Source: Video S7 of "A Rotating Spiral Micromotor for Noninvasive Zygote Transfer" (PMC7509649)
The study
The authors 3D-print micrometre-scale helices and spirals in photoresist, coat them with thin metal layers including iron, and drive them with a uniform rotating magnetic field (up to 20 mT). They test them as carriers for single mouse or cow oocytes and zygotes.

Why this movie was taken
It tests one spiral with one mouse oocyte (the related figure legend says zygote) in M2 culture medium in a PDMS microfluidic channel. The oocyte is unstained; there is no fluorescent marker. The spiral, scaled for mouse cells, has a tubular opening of about 130 µm; mouse oocytes/zygotes are about 50–80 µm. An operator steers by tilting the field's rotation axis with a 3D mouse, so the spiral can lie flat or stand upright; field frequency was varied between 0.5 and 5 Hz. Inverted microscope, seen from below, 10x, recorded at 10 frames per second. Printed labels give the task, playback speed (2x in the frames checked) and medium. No clock or scale bar is visible in those frames.

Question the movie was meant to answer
How do the spiral and the oocyte move relative to each other and to the channel under magnetic control?

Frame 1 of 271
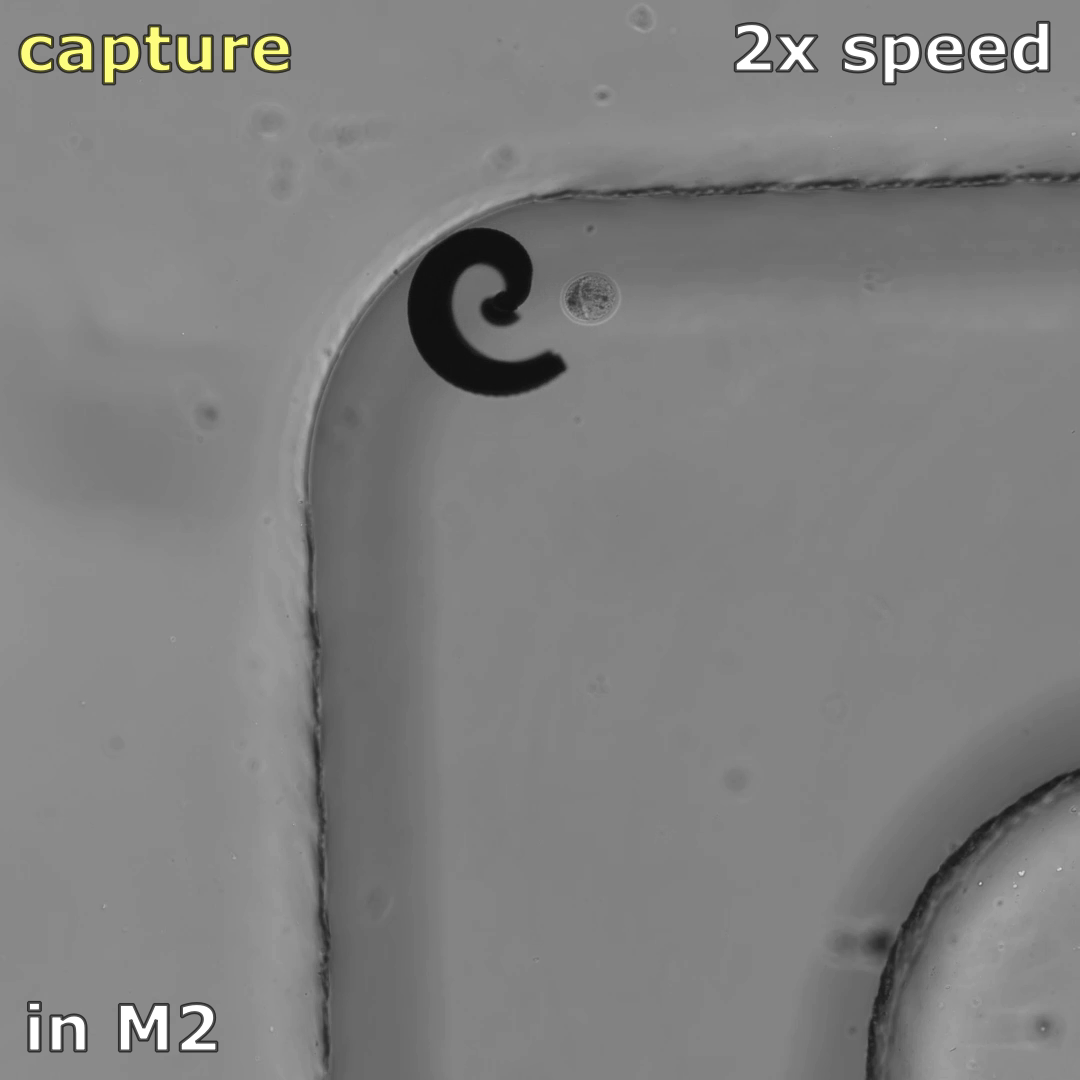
The cell here is a single mouse oocyte (possibly a zygote), which cannot swim: it has no motor of its own, and in the body cilia and muscle of the oviduct move it along. In this channel it can only sink, be carried by flow or be pushed. The iron-coated spiral is the motor, because a rotating field twists it and it rolls or screws through the medium. At this size viscosity dominates, so the cell should stop almost as soon as the push or flow stops. M2 is HEPES-buffered, which keeps pH steady for cells handled in air. The experiment asks whether the spiral can gather the cell into its cavity and carry it without a pipette.

At the start the cell is still free, just outside the gap between the spiral's inner tip and outer arm. The spiral sits in the channel's curved corner with its coil seen face-on, and its gap faces the cell. The cell is round, with a granular cytoplasm inside a thin clear rim, probably the zona pellucida, the glycoprotein coat that would take any contact. No cumulus cells surround it. I see no clear pronuclei, so fertilization can't be judged, and unstained texture alone doesn't establish viability. One frame cannot show whether either is moving.

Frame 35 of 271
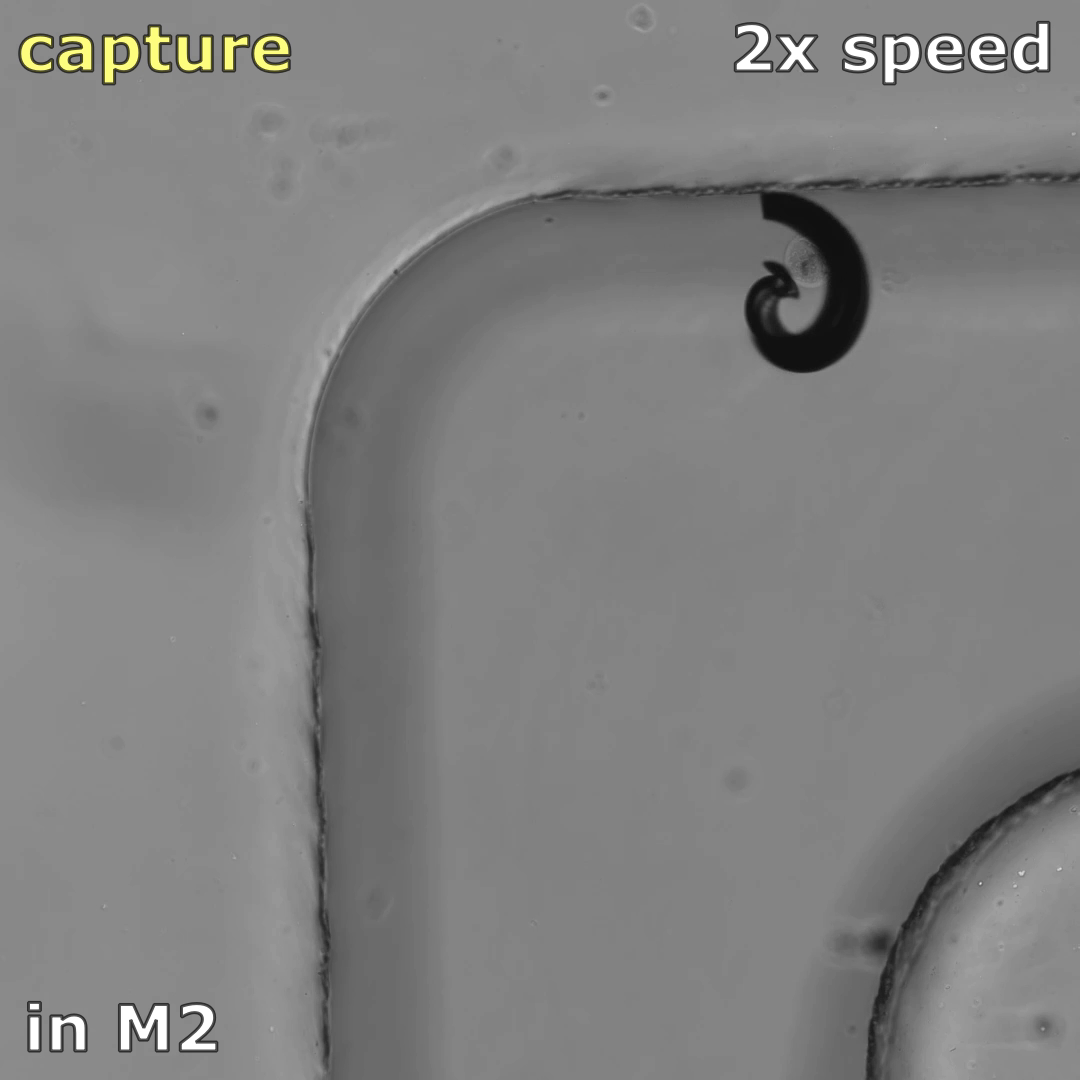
The spiral scoops the cell in: it turns with the open end of its outer arm leading, so each turn drives the mouth over whatever lies ahead. On the first turn the arm passed between the mouth and the cell, leaving the cell outside and then pinned briefly between the coil and the channel wall. The wall probably helped by keeping the cell from sliding away until the open mouth came round again, about halfway through the interval, and took it in. Over the next two turns the cell slipped inward, from the very end of the arm to a place between the arm and the inner tip, while the spiral carried it along the wall out of the corner. This coupling fits contact with the arms plus viscous drag, with no sign of adhesion. The coil also wobbles once per turn, showing its windings obliquely and then face-on again, so it does not spin exactly flat.

The cell stays round with its clear rim intact, so the probable zona shows no visible damage, though this says nothing about developmental competence. The cell is still partly overlapped by the arm near the mouth, so capture looks shallow and could yet fail.

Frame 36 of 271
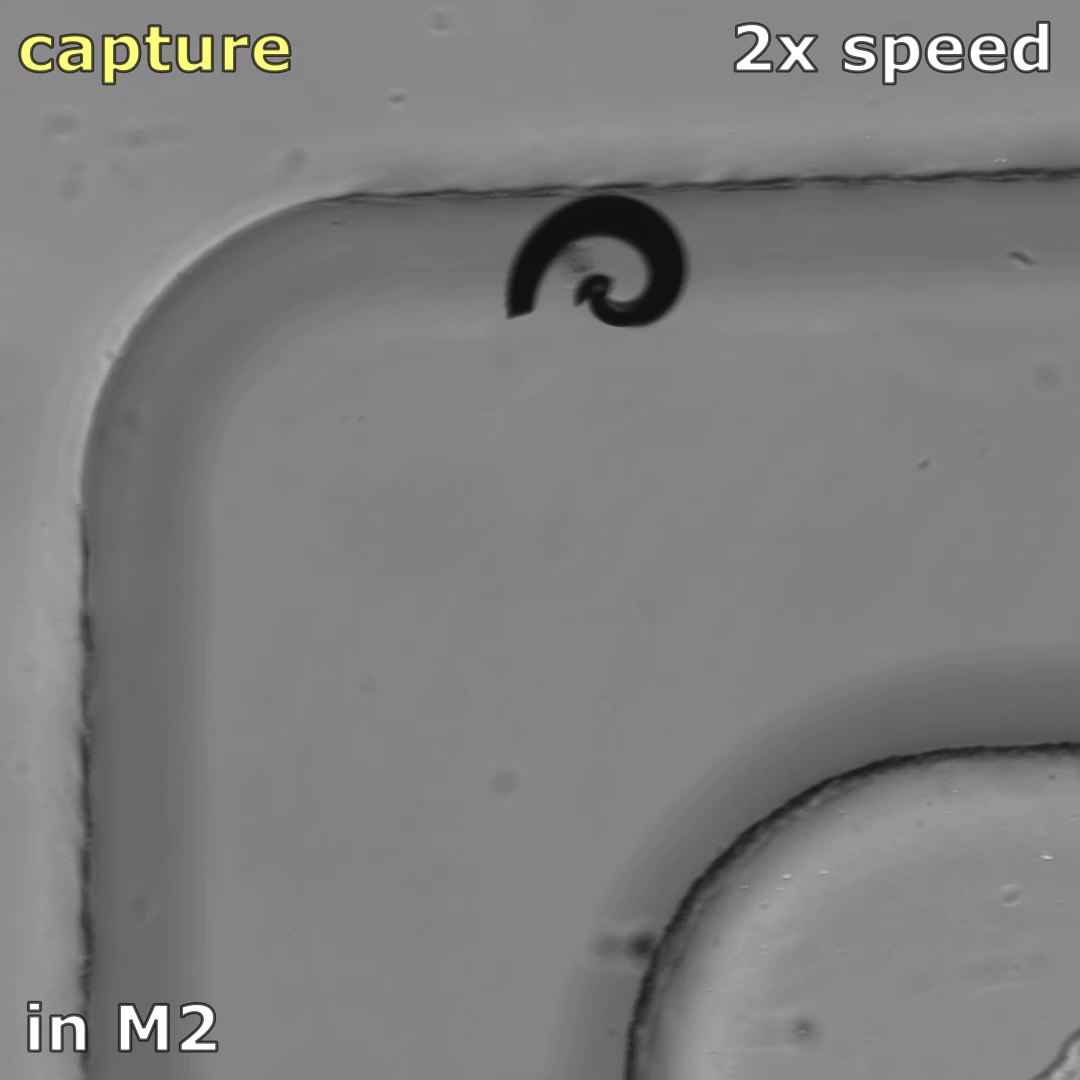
The spiral keeps hold of the cell through roughly another quarter turn, so the capture that looked shallow has not failed. The mouth, which opened along the wall, now faces the open channel, yet the granular cytoplasm still shows as a faint patch between the outer arm and the inner tip. The cell has therefore gone round with the coil and kept nearly the same place in its mouth. Because the wall no longer lies across the opening, retention here probably depends on the arms and on medium turning with them, though gentle sticking of the zona can't be excluded from this step alone.

Neither body has advanced much along the wall: the large shift is the view moving with the stage, and the spiral mainly turned in place. The cell is blurred and its clear rim is not resolved, so this moment says nothing about deformation or zona integrity.

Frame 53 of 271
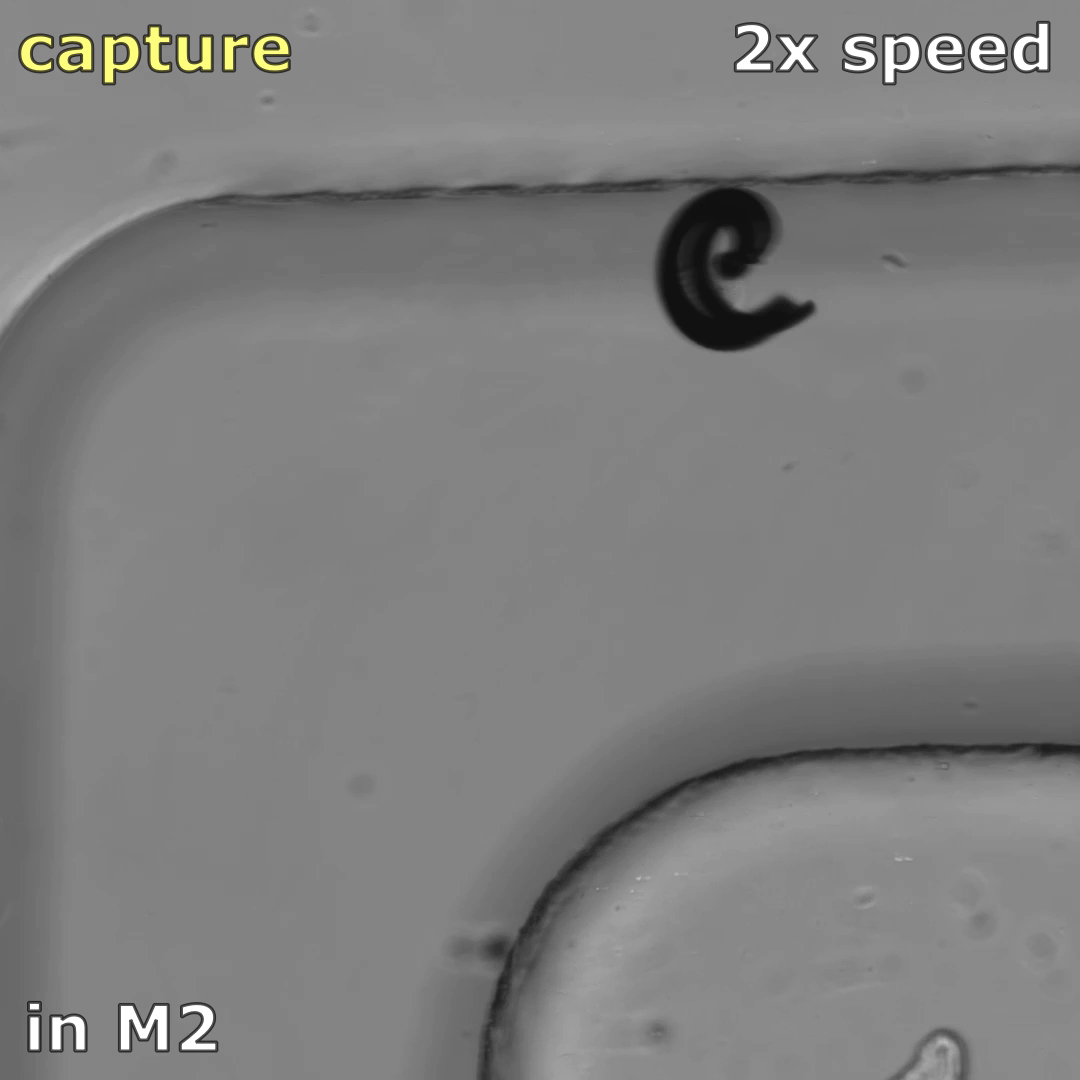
The spiral now carries the oocyte along the wall, so a shallow capture is becoming transport. Over a little more than three turns both advance about one and a half coil widths along the channel, roughly half a width per turn. The cell has no propulsion, so contact with the arms and drag from the medium turning with them most likely carry it. Within the coil it moves inward, from the mouth side of the inner tip to a place held between the tip and the middle of the arm. The spin keeps the arm's open end leading, so each turn tends to push the cell in rather than out.

The coil looks oblique at one phase of every turn and nearly face-on at the others, just as it did during capture. This is a repeating wobble, not a lasting tip-up, probably because the field's axis is not exactly along the coil's axis or because the wall tilts the coil as it rubs past. At the end the coil happens to be in its oblique phase and largely hides the cell.

When the cell comes into clear view during these turns, it is still round with its clear rim, so handling causes no visible deformation. No escaped cell appears nearby.

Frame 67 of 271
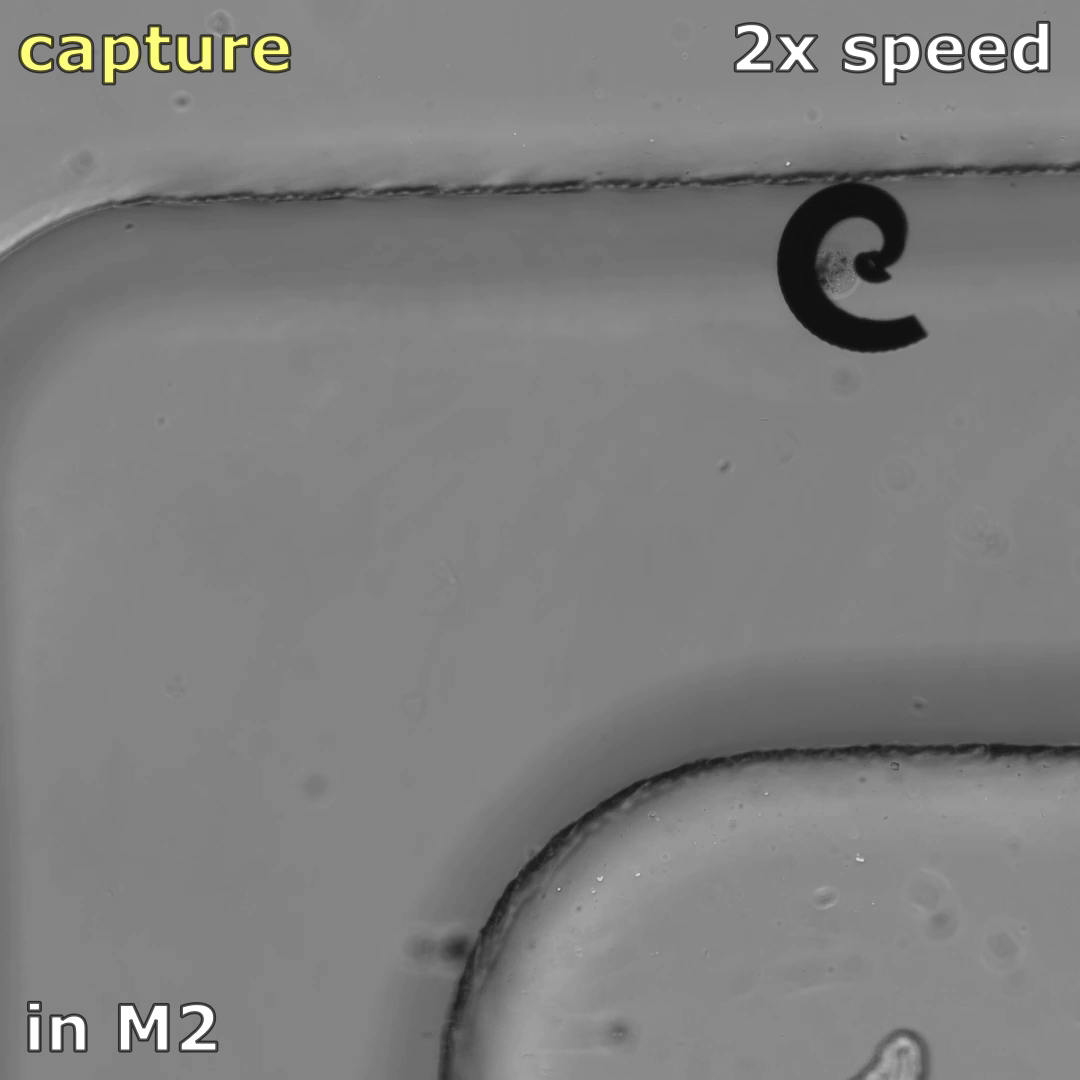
The spiral keeps carrying the oocyte along the wall, advancing by about one more coil width relative to the channel. Its once-per-turn wobble continues for about the first half of the interval and then disappears, leaving the coil evenly face-on at every orientation. The operator has probably brought the field's axis in line with the coil's axis.

The open flat coil still holds the cell, so retention requires neither wobble nor an upright spiral. The cell keeps nearly the same place between inner tip and outer arm at successive orientations. It therefore orbits with the cavity, probably through contact and co-rotating medium, though sticking of the zona remains possible. A small rod-like particle lying ahead is swept into the cavity as the mouth comes round, and once inside it shifts past the cell from frame to frame. The cavity therefore stirs its own medium and takes in other objects as well as the cell.

Contact or near-contact with the wall probably converts some of the spin into forward movement. The cytoplasm is again clearly granular, and part of the clear rim shows beside the tip. The visible outline looks uncompressed, but the arm hides the far side, and the granularity doesn't settle viability.

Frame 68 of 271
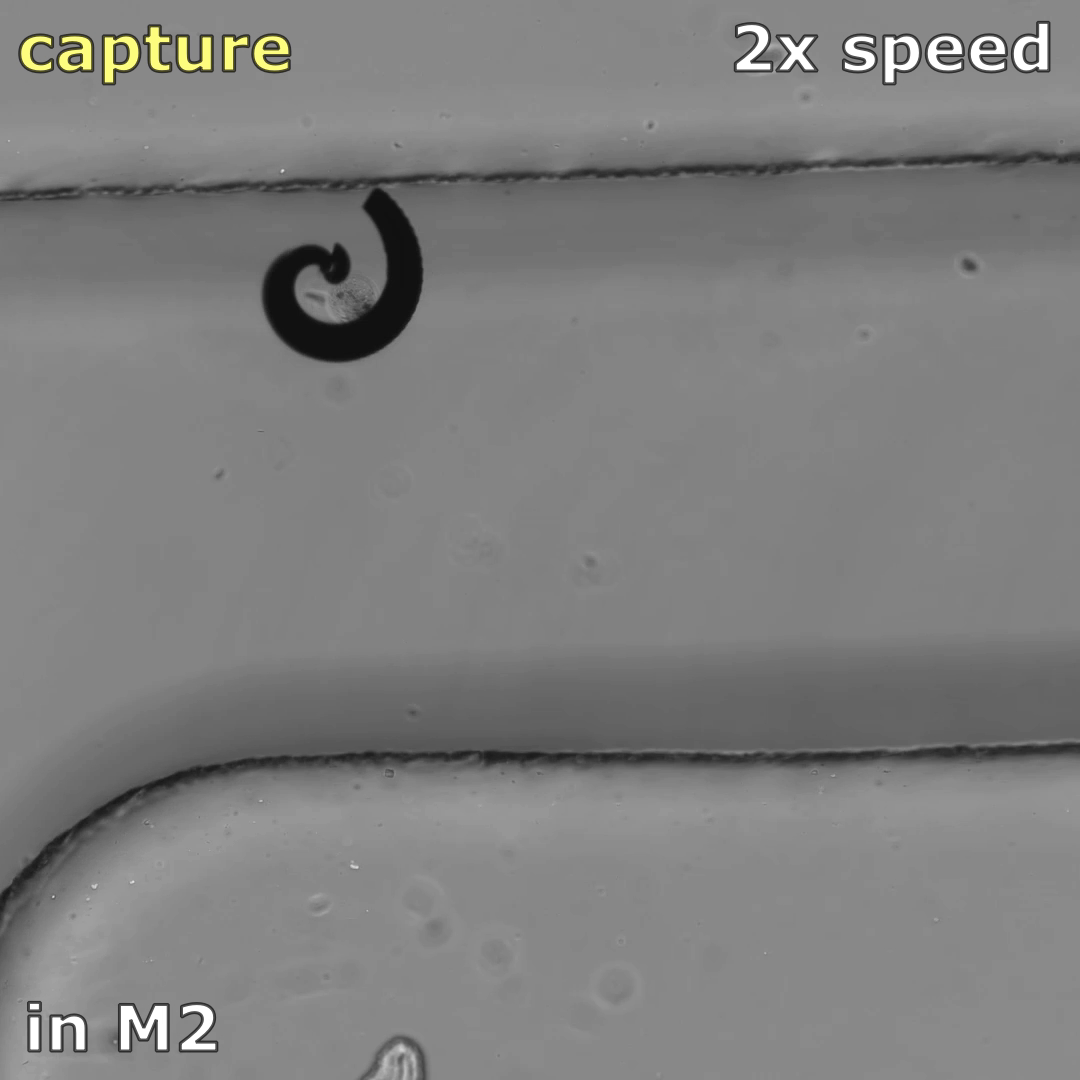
The spiral turns almost in place and takes the oocyte round with it, while the large shift of the scene is again the stage following them. Measured against fixed marks on the channel, the coil has barely advanced, yet its outer arm has swung by about a third of a turn, so its end now points at the wall. The cell has moved through a similar angle around the inner tip, keeping its place in the cavity.

A coil rolling without slip would have travelled about its own width during that turn. This qualifies my earlier idea that wall contact drives it forward: the wall grips poorly, and much of the spin probably goes into shearing the medium. That leaves the cell orbiting with the spiral more than being transported.

Retention still needs only the flat coil, probably through contact and co-rotating medium. The cell's visible outline remains round and its cytoplasm granular, with no obvious squeezing, though the arm may cover part of its edge.

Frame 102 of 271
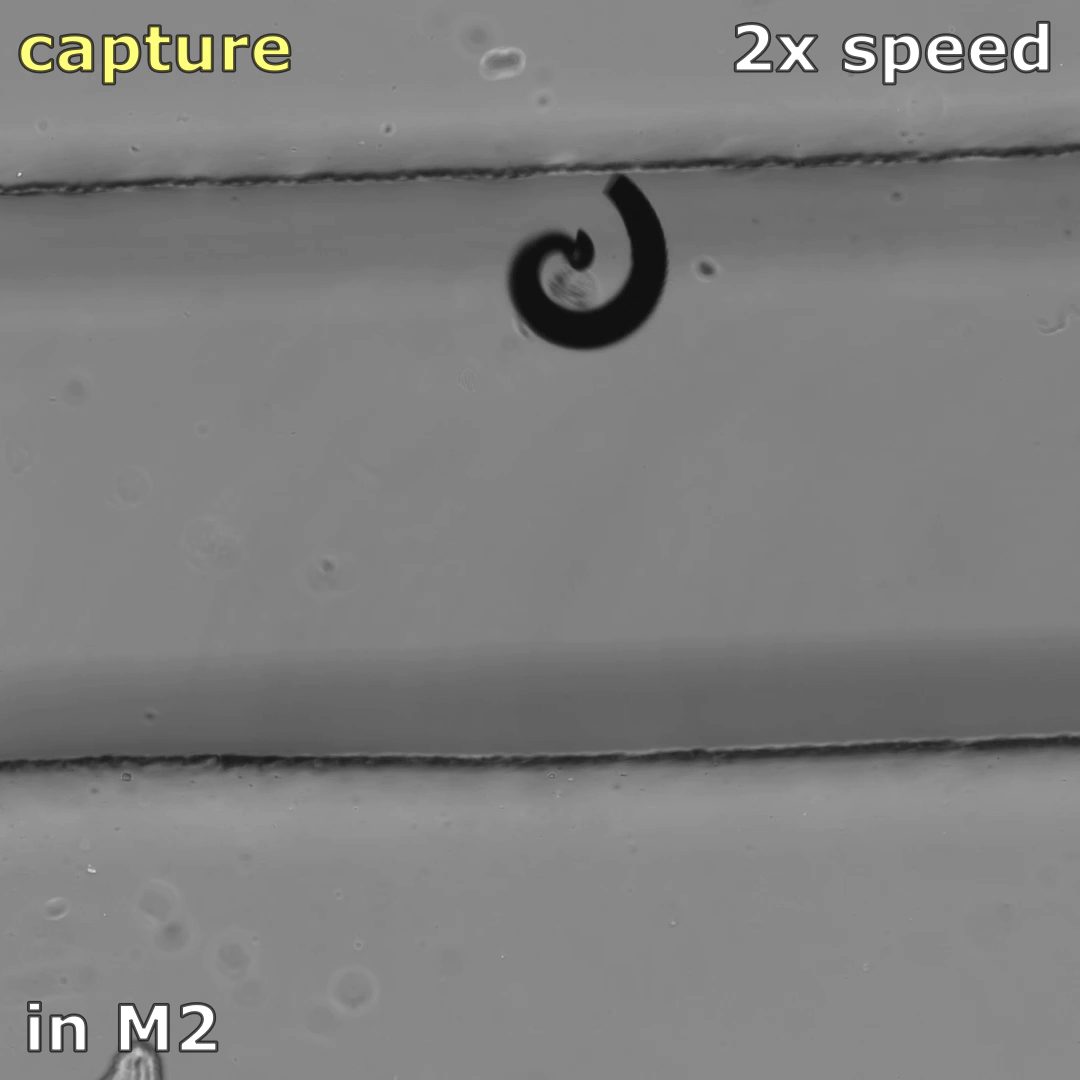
The spiral shifts from mostly turning in place to carrying the oocyte effectively, advancing about three coil widths along the wall relative to fixed channel marks. It first creeps less than one width, then moves roughly three times faster. Two things change together. The spin speeds up: the coil turns about 60–90° between views at first and probably 180° or more later. Travel per turn also roughly doubles, from about an eighth to about a quarter of a coil width. The faster spin is probably a higher field frequency. The better travel per turn goes with parts of the coil falling out of focus, so a slight tilt probably lets its edge push against the floor. My note that the cell was orbiting more than being transported therefore applied only to a brief phase.

The cell also slips within the cavity, settling deeper around the inner tip. The rod-like particle instead circulates round the cavity past the cell and then leaves through the mouth about halfway through the interval. Light objects therefore recirculate and escape while the larger cell is driven inward and kept. This argues against firm sticking of the zona and favours loose caging, with contact and internal flow pushing the cell in. Its late streaky texture probably reflects blur, so it is not evidence of injury.

